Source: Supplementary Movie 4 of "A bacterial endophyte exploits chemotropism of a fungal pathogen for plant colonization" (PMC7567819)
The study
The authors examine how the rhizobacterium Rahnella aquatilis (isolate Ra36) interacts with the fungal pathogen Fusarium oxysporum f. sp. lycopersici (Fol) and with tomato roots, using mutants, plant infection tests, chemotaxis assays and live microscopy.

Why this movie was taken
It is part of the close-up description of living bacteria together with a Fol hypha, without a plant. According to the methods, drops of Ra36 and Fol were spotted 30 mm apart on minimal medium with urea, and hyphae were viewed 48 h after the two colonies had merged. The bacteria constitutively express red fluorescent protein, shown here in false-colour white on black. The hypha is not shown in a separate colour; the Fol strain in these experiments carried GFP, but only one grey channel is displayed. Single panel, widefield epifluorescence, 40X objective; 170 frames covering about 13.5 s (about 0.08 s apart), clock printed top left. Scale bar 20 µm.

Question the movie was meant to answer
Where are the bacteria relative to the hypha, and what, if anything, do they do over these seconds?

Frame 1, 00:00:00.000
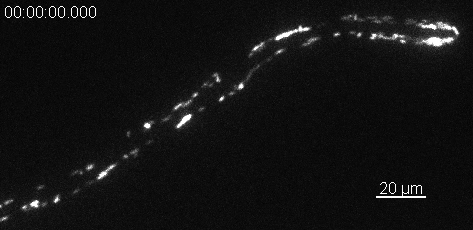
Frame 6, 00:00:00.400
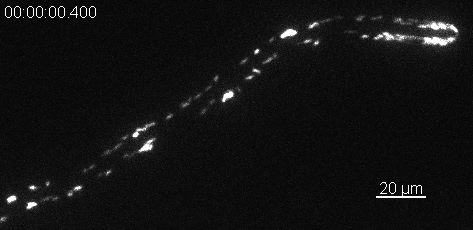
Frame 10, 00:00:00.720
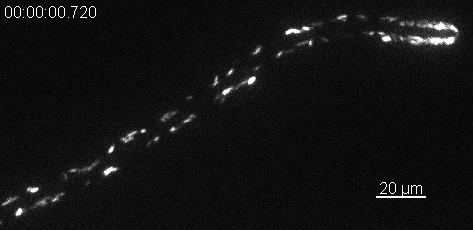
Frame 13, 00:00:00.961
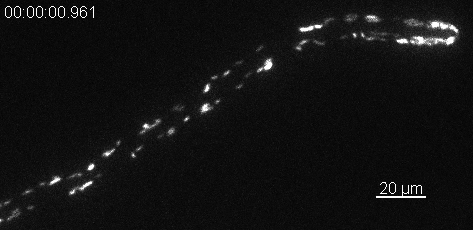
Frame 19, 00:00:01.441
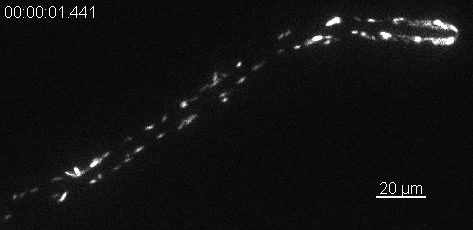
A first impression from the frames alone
Ra36 uses two lateral lanes and leaves the middle of the hypha almost empty. In every sheet frame Ra36 forms two separate rows along the hyphal sides, with a dark stripe between them that closes only at the apex. If liquid coated the whole hypha evenly, cells on its upper and lower faces should at times project into the stripe, at least as blurred signal. Inference: the track is probably two wedge-shaped water channels where the hypha meets the substrate, or a film thick enough only at the sides, and not a uniform sleeve. This would explain straight runs, head-on jams within a lane and rare escape. The notes speak of one film and do not explain the empty centre. Caveat: with widefield optics, cells above or below focus may be dim, and the edges of a sleeve look brighter because cells overlap there in projection.

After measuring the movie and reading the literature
Bacteria travel beside, not over, the fungal thread
On one closely filmed Fusarium thread, swimming Rahnella kept to the two flanks and left the middle almost empty (9 of 9,391 detections, none a distinct cell), perhaps because only the water beside the thread is deep enough for them.

What is missing comes first. No z-stack, liquid dye or comparison of raised with lying hyphae exists in this material, so the shape of the water film cannot be measured; the mechanism below is inference.

The observation itself holds. On the one hypha filmed at 40X, Rahnella cells move along both flanks and leave the strip over the axis almost empty for 13.5 s, the rows joining only at the apex. Centre signal is 13-15% of peak in 6 of 6 segments. Of 9,391 cell detections, 9 lie within 1 um of the axis, against about 2,180 for an evenly filled sleeve; none of the 9 is a distinct cell when inspected, and 8 sit beside a very bright lane.

The obvious objection is that a hollow sleeve looks bright-edged and that defocused cells go dim. Injected cells show that counting does miss strongly blurred ones. Blur spreads light without removing it, however: an even sleeve should give a centre of at least 55% of peak, and 28% of all light near the axis where 2.3% is found, partly glare. An even distribution of cells is thus rejected for this hypha.

Why the middle is empty is less certain. In the bright-field movie a pale line, perhaps the liquid edge, runs about 6 um outside each wall and closes round the tip. Cells move within the inner 3.5 um, 16 times more on one flank. Bacteria fill webs at hyphal forks. These favour liquid fillets beside the hypha. Not in favour: the two lanes of the main movie carry similar, correlated loads, so separate channels are not shown; twin rows appear in 12 of 12 chosen hyphae of Movie 5 but only 5 of 8 in Movie 6, and both are too blurred to test a sleeve. A coverslip could produce the same lanes; mounting is not stated.

The authors print the pattern: Fig. 4c shows two red lines flanking the green hypha, while the text speaks of a film 'covering' or 'surrounding' hyphae. A meniscus beside a hypha is already the design idea of a printed device, and bacteria concentrated at the perimeter of hyphal liquid are reported for Pseudomonas on Pythium.

This is therefore a well-measured case of a known kind. What remains new is a number for one hypha; exchange of cells mainly round the tip is an untested idea. Cross-sectional imaging with dyed liquid would decide.

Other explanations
1. Liquid trapped between agar and a coverslip, hypha touching both: 17%. Mounting for 40X is not stated. Twin rows in stereomicroscope Movies 5-6 weigh against it, but their mounting is not stated either.
2. Full surrounding film, with cells preferring the equator or corners: 10%. Swimmers can follow surfaces and corners; such an empty centre would need a strong preference. Not excluded.
3. Even sleeve, centre dim only by projection or defocus: 4%. For: strongly blurred single cells escape counting, and Movies 5-6 cannot tell. Against: integrated central light about 12-fold too low.
4. Hypha hides cells by absorption or lensing: 3%; it should not remove light from cells above it.
5. Display scaling or thresholding: under 1%; background noise is preserved.

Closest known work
Nearest idea: PMC9476585 (opened): printed bar replicating 'the liquid film formed by surface tension next to a hypha' as a meniscus in which motile cells disperse. Differs: artificial, far larger, no hypha.
Nearest observation: PMC13637486 (opened): P. putida on Pythium only within liquid films 'with a higher concentration at their perimeter'. Differs: patches in a microchannel; no two-lane statement in passages read.
PMC5780524 (opened): Serratia swims in the liquid layer around Mucor hyphae. PMC9239063 (opened): hyphal liquid reaches about 10 um out on agar. PMC7574024 (opened): B. subtilis runs both ways along hyphae and reverses at tips. No lanes described in passages read; their figures and movies were not inspected.
Left as new: only the measurement that the axis is near empty and does not fit an even sleeve, for one hypha.

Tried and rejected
Even sleeve seen in projection: rejected by centre/peak and integrated light. Cells crossing the axis: 9 candidates, none a distinct cell, but blind above about 1.5 um blur. Movies 5-6 as independent sleeve tests: too blurred; in the model, the two-lane dip also fills in at such blur. Movie 6 twin rows: 3 of 8 failed, and profile g is doubtful because of a neighbour. Movie 4 lane independence: not supported. Not tested: jams, escape rate, single-cell lane switching. Movie 3's axis fit has two jumps; the two flank values come from stretches between or after them and agree (15.7, 16.2).

